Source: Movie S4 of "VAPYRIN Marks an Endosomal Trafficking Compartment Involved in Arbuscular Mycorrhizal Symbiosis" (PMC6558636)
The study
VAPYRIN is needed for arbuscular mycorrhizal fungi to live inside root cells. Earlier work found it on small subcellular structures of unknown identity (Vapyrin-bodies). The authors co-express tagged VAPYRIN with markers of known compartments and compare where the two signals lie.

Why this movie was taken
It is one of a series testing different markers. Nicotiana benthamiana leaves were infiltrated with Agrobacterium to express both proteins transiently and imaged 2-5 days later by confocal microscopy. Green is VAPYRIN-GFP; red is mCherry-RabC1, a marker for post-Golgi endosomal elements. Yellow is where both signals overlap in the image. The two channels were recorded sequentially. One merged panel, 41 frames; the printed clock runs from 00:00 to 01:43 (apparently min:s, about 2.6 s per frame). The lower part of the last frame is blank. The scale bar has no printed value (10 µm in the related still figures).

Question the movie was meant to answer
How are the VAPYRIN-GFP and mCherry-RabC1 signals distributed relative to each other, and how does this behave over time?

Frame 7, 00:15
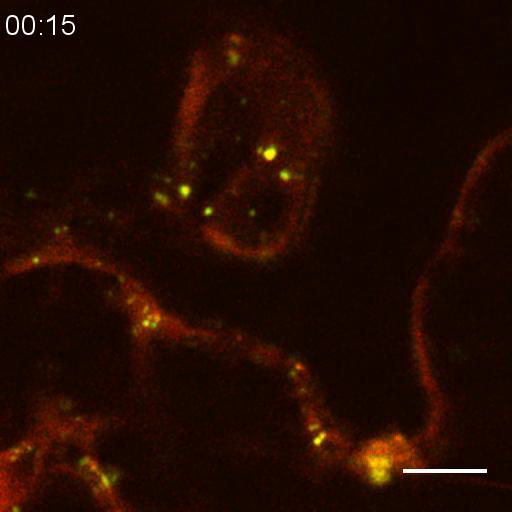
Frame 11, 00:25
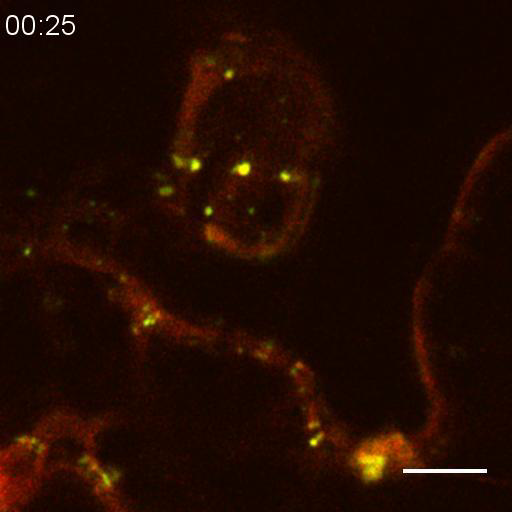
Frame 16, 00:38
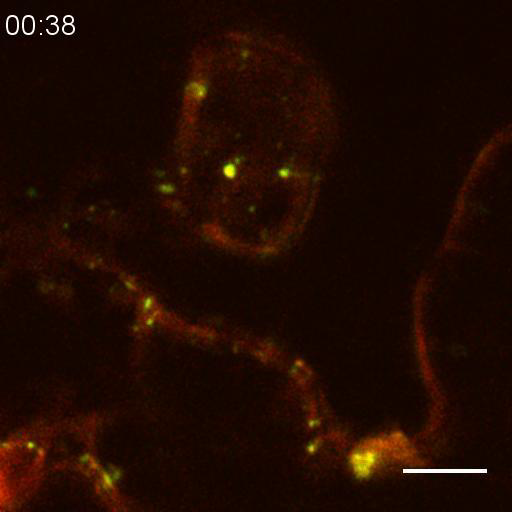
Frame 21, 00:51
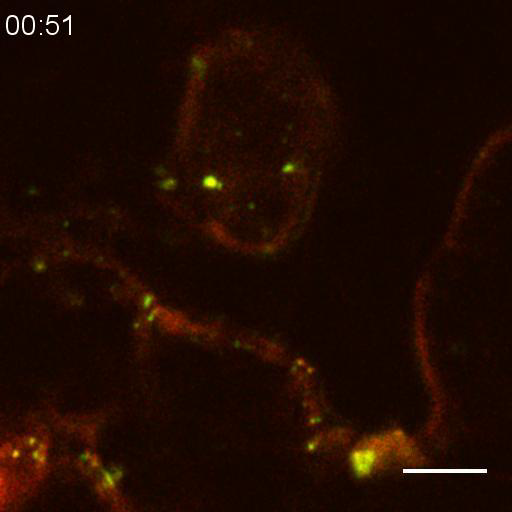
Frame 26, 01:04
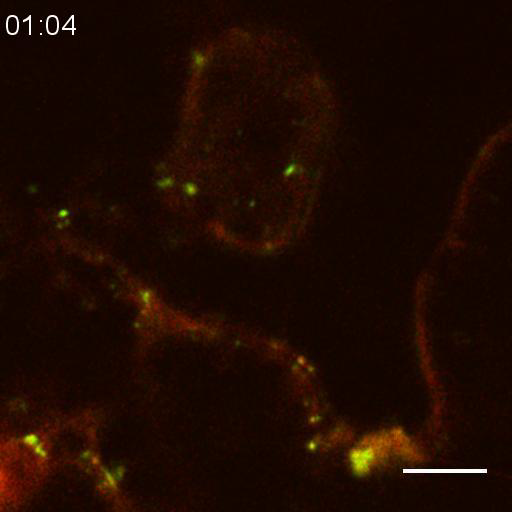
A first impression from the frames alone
The satellite orbits the bright body in one direction, through more than half a turn in about 36 s. Seen: the satellite lies on the left (leading) side at 00:20-00:25, upper left at 00:28-00:30, on top at 00:33-00:36, upper right at 00:38-00:46, right at 00:49-00:51 and lower right at 00:54-00:56. I see no reversal, only one sense of turning, by roughly 200-240 degrees, while the pair creeps and stays about 1-1.5 µm apart (if the bar is 10 µm). The notes describe separate 'swings' but not this steady rotation. Inference: two unlinked cargoes or random tumbling would be expected to reverse. A one-way turn suggests a linked pair rotated by local shear of the cytosol, by off-centre motor pull, or by rolling on a track. It also suggests that the satellite is attached off-centre to a single body.

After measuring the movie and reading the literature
Small plant-cell spot swings around its larger partner
In one plant-cell movie, one small spot travelling with a larger VAPYRIN-labelled body swung about two thirds of a turn around it in about 31 seconds, with one stall and small step back; only this one pair did so, and what turned it is untested.

This rests on one pair in one movie, and no label shows what turned it. No comparable case was found in the three other two-colour movies tested (0 of 3).

The pair itself is real. A bright body carrying VAPYRIN-GFP and mCherry-RabC1 has a dimmer companion carrying both labels, about 1.2 µm away if the bar is 10 µm. Fits that allow for saturation recover it in every frame from 7 to 23, and green and red, recorded one after the other, give matching angles in most of them.

From frames 4 to 11 the companion stays on the left, including during a run reaching 1.3 µm/s. Between frames 11 and 23 it goes over the top, to the right and then below: 247 degrees clockwise in 31 s. The first reader's sense and size are right. The start is two frames early, and 'no reversal' is too strong: the turn stalls at frames 17-19 with a step back of 7.5 degrees, larger than fit error.

What turns it? Joint travel and a circular path fitting better than a straight pass favour a link. Against a rigid link, the companion has almost no net displacement in frames 11-17 while the body moves 19 pixels past it, the separation varies between about 1.0 and 1.6 µm, and frames 17-23 fit a straight pass equally well. A body moving past a flexibly tethered partner describes this best, but the tether is inferred. Rolling of the body alone would need a radius of 1.3 µm, too large. Shear against one nearly still dot below has the wrong sign; flow above is unknown. The turn is not tied to slowing: angular step size is unrelated to speed.

Chance is unlikely for this pair alone but not excluded once selection is counted. Randomising the sign of the measured steps gives P = 0.0016, allowing for choice of window; this becomes about 5% over 36 pair runs in this movie and about 24% over 174 in four movies. The automatic scan measured the target's angles poorly, so its lack of other cases is weak evidence. The strongest S3 candidate went back and forth.

The paper measures pair distance and overlap, not angle. Fig. 2d shows the companion without comment, and Fig. S3 shows a group changing orientation, also without comment. Turning of moving cargo is established for animal endosomes. What is left as new is one slow swing of a plant pair. Fast imaging with actin and ER labels would separate tether, motor pull and chance.

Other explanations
1. Random tumbling of a linked pair, picked by eye (about 30%). The reader's argument that tumbling would show frequent reversals is only partly borne out. For frames 4-23, allowing for choice of the best 12-step window, P = 0.00025 for Gaussian steps, but this null assumes equal step sizes and the real steps are not equal; keeping the measured step sizes and randomising sign gives P = 0.0016. The latter implies about 5% for at least one such case in 36 runs and about 24% in 174 (inference). Fixed-window Gaussian values were 0.0035 (frames 11-23) and 0.012 (frames 4-23). None of 174 automatic runs reached the target's normalised turn (maximum 2.08 against 3.39), but the target's own automatic trace did not either, so this does not count as strong evidence. Chance is unlikely for a pair named beforehand, but not excluded after selection.

2. Two unlinked bodies passing (about 10%). For: the satellite has almost no net displacement in frames 11-17, and frames 17-23 fit a straight pass. Against: joint travel from frame 4 and separation within about 1.7 µm for 20 frames.

3. Rolling of the single body on a track (under 5%). Turn rate 0.14 rad/s and speed 0.18 µm/s imply a radius of 1.32 µm, above the apparent body radius (fit sigma about 0.45 µm) and close to the pair separation.

4. Shear of the cytosol (disfavoured, not excluded). Still fluid below, judged from one nearly still dot, gives the wrong sense. Flow above was not measured.

5. A series of passing puncta (under 5%). Amplitude stays about 70-130 and position is continuous in frames 7-23.

6. Imaging artefact (under 5%). The sequentially recorded channels give the same angles in most frames.

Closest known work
Nearest: PMC11304332 (opened by passage): angular steps of gold-nanorod endosomes in animal cells during runs and pauses. Same: cargo turns during transport. Differs: microtubule motors, discontinuous steps, 3D rotation of one endosome. Left as new: one slow in-plane swing of a two-body plant pair.

PMC6558636 (opened by passage): same movie; VAPYRIN bodies move with Golgi at constant short distance. Same: lasting pairs. Differs: no angle measured; pairs are between two colours.

PMC9767927 (opened by passage): kinesin-coated nanorods rotate in one sense in vitro; cites Kaplan 2018 on endosome rotation (not opened). Differs: purified kinesin on microtubules.

PMC13680970 (opened by passage): N. benthamiana organelle runs and wiggling pauses; motor, hitchhiking and flow models. Same tissue. Differs: no pair rotation in the passages read.

PMC5853478 (not opened; search hit): ER-Golgi tethering, relevant only as a possible tether.

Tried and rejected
Dropped after a check: the claim in my first draft that the pair keeps its orientation while running fast and turns when the run ends. Step size is unrelated to body speed, the quietest frames (8-11) are already slow, and the turn begins about 8 s after slowing. No automatic run in any movie had a fast step (over 0.6 µm/s), so this cannot be tested elsewhere.

A first pair scan missed the target and counted time-stamp digits as pairs; its negative was discarded.

A second scan masked the stamp and recovered the target, but false peaks inside the saturated body gave -320 degrees instead of the fitted -247. Automatic angles are only rough.

Its best S3 hit (+190 degrees, frames 6-25) was inspected: the VAPYRIN spot moves from left to top and back, with the red blob splitting. Some S3/S5/S6 runs turn about 90-130 degrees, mostly with several reversals (one S5 run, -87 degrees, had 1 of 9); these were not individually fitted.

Free fits in frame 10 (green) and 21 (red) swapped the two objects; the constrained fit fixed these.

